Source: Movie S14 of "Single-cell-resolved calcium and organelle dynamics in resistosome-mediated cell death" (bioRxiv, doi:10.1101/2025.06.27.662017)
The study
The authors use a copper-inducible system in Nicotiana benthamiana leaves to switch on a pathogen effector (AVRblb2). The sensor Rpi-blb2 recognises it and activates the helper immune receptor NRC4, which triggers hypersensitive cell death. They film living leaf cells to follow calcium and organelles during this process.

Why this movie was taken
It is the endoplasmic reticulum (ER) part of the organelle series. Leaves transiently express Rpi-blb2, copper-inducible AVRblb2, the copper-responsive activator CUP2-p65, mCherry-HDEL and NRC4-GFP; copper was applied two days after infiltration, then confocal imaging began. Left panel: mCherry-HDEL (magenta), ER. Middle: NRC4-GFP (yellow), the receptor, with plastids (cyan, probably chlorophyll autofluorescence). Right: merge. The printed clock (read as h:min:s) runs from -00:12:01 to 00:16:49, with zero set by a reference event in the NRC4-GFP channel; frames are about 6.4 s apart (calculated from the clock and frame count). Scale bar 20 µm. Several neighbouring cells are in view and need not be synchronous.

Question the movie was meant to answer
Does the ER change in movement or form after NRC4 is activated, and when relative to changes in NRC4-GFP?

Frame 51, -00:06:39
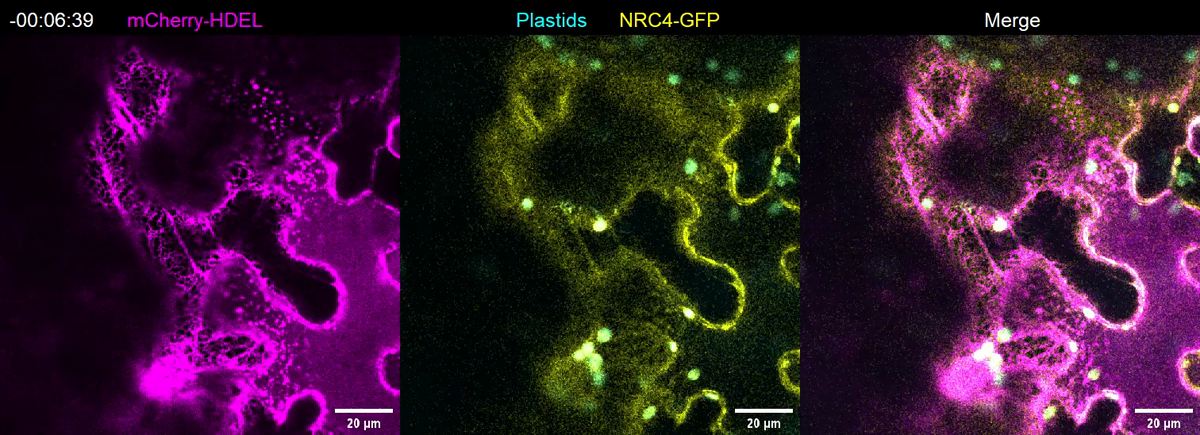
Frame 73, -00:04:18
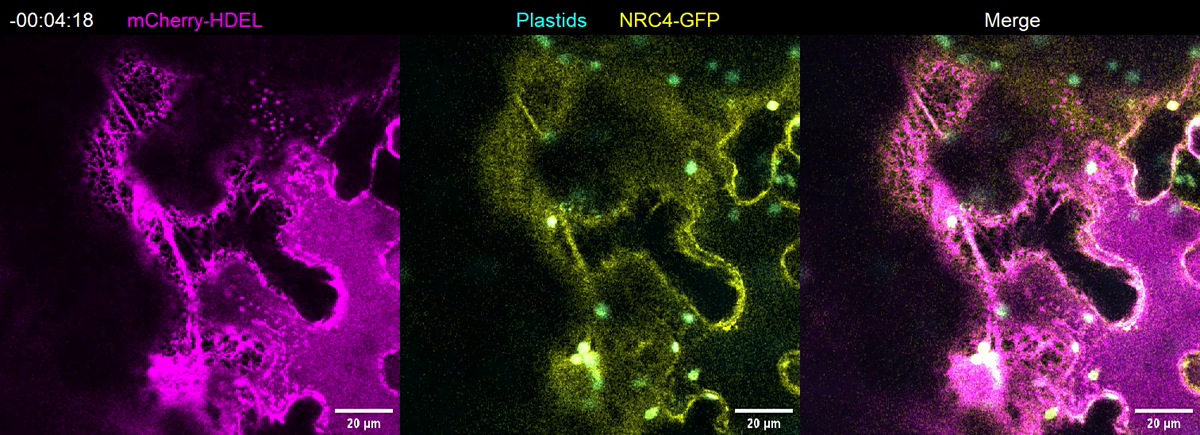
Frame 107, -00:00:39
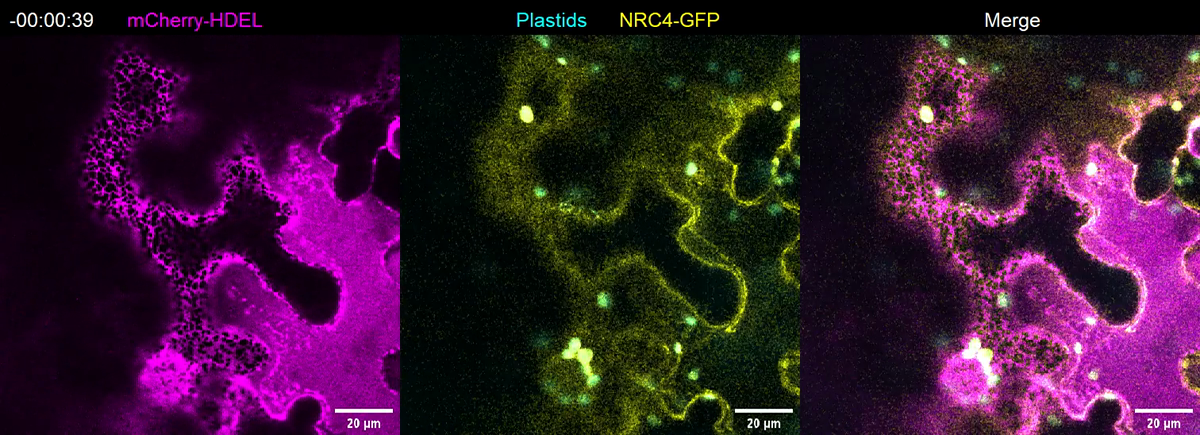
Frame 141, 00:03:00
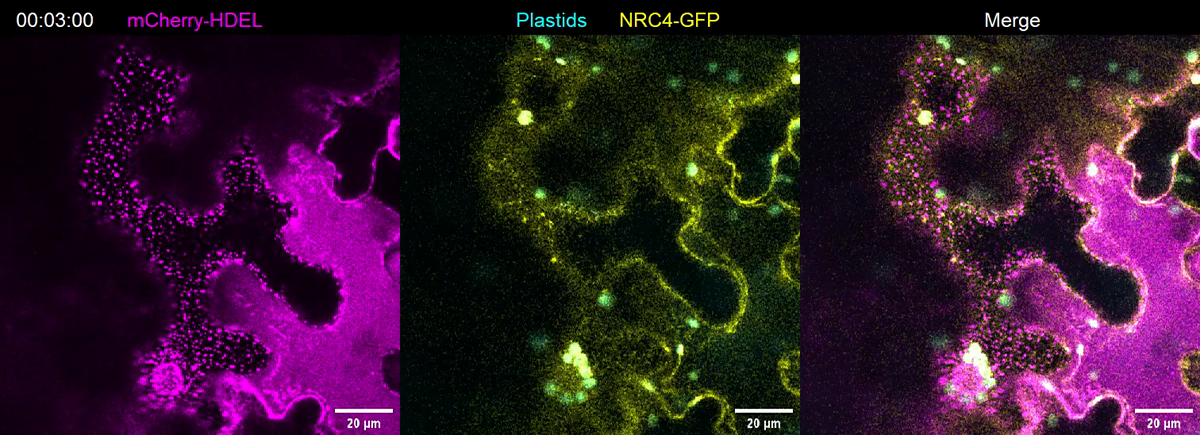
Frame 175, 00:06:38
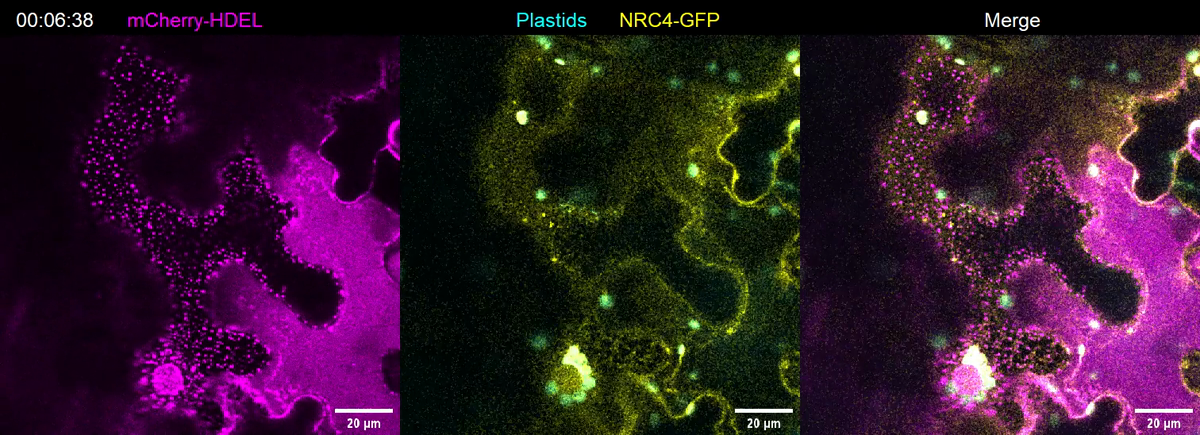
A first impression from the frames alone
ER and plastid motility stop while the ER is still a connected mesh, before NRC4-GFP puncta and before fragmentation. Frames show the thick ER strand thinning from about -02:28 and gone by about -01:00. The mesh is then nearly motionless but still closed, and plastids are parked. NRC4-GFP puncta are first clear near zero and polygons open from about 00:30. The one-to-two-minute lag makes motility loss a separate, earlier step. Inference: an early calcium rise from NRC4 assemblies too small to see, or from another source, may inhibit myosin or disassemble actin. The visible puncta would then be a late readout of activation rather than its start.

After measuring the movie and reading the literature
ER freezes before receptor clusters and ER fragmentation
In the one dying leaf cell measured, the endoplasmic reticulum stopped moving about one to one and a half minutes before the printed time of receptor clustering and before most of the network broke up, an order the authors already report.

What could not be tested comes first. This movie has no calcium or actin channel, there is no second ER movie, and no uninduced or channel-dead ER control was available. Cause is therefore untested, and the ER result rests on one cell.

In that cell the observation holds. ER motion settles in 7 of 7 regions, with the last frame-to-frame correlation below 0.95 at -1.51 to -1.08 min. The thick strand is gone by frame 104 and the mesh looks closed to about frame 119. NRC4-GFP spots rise from +0.2 min in the middle region and +1.2 min in the left lobe, and separate ER bodies multiply from about +1.3 min. Plastids slow from about -3 min, by rough tracking. Drift does not explain this.

Some measurements pull the other way. Left-lobe pieces rose, and the largest piece shrank, between -2.2 and -0.9 min, before puncta; automatic hole counts did not confirm a closed mesh. In the authors' plot, 1 of 3 cells loses mesh before zero. Slow shape change continues through zero. So motility loss precedes most, not demonstrably all, remodelling.

Other markers agree in part. Arrest precedes puncta in 2 of 3 wild-type movies scored, S11 and S7; S4 cannot separate the two events. With NRC4-3A, puncta form while the cytosol still moves, though its correlation also rose.

The interpretation is partly supported, by other experiments in the same paper: NRC4 membrane enrichment coincides with calcium onset, puncta follow the calcium peak, and the authors call puncta post-activation clusters. They propose calcium-driven cytoskeleton breakdown. Myosin inhibition is only made possible by in vitro work at high calcium.

The finding is not new. The paper states that ER movement stopped about four minutes before puncta while the network stayed intact, then fragmented; the movie legend and summary figure repeat it. What remains is timing. My lag to the printed zero is 1.1-1.5 min, but in the left lobe, which Fig. 6A shows, local puncta come about 2.4 min after arrest. Fig. 6A already shows separated bodies at its zero, while the movie shows a mesh at its own. The figure and movie zeros probably differ, which would explain part of the gap; this is inferred by eye. I confirm the observation and score it low.

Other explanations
1. Calcium inhibits myosin XI before actin breaks (0.35, not exclusive): purified MYA2 ATPase fell 30% with 100 uM calcium, a very high dose; untested in these cells. 2. Energy failure: mitochondria stop and round up 2-3 min before puncta (0.2); untested. 3. NRC4 assemblies already present but below detection (0.3 or more, compatible with the best explanation and close to the authors' own view); detection of puncta is noisy here. 4. Imaging stress, drift or focus (below 0.05 for drift; stress is not excluded by any uninduced ER movie): no shift, all seven regions finish within about 0.4 min.

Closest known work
Nearest: the source preprint 10.1101/2025.06.27.662017 (opened). Same cell, same order, same interpretation; what is left is only a timing correction. PMC8873201 (opened at calcium passages): Arabidopsis myosin XI ATPase falls with calcium in vitro; no immunity or ER. PMC3466136 (opened at streaming passages): lace plant developmental death, movement stops after tonoplast rupture, here well before cell collapse. PMC11467418 and PMC10726010 (not opened; abstracts only): cell death at the vacuole; ER and plastids moving together in healthy cells.

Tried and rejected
Automatic hole counting failed on meshes visible by eye and was discarded. Plastid displacement is noisy, with mis-matches (90th percentile up to 137 px), and is support only. S2 is an imperfect comparison: correlation in the puncta-forming cell itself rose from 0.42 (lowest 0.33) to 0.67, towards arrest, though it stayed below S4 (0.81-0.85) and the cytosol visibly rearranged; brightness and markers differ. In S4 correlation fell back to about 0.6-0.8 late, as the signal dimmed, and in S11 two lower regions fell to about 0.7 late, cause not tested. Failed runs repeated: checks.

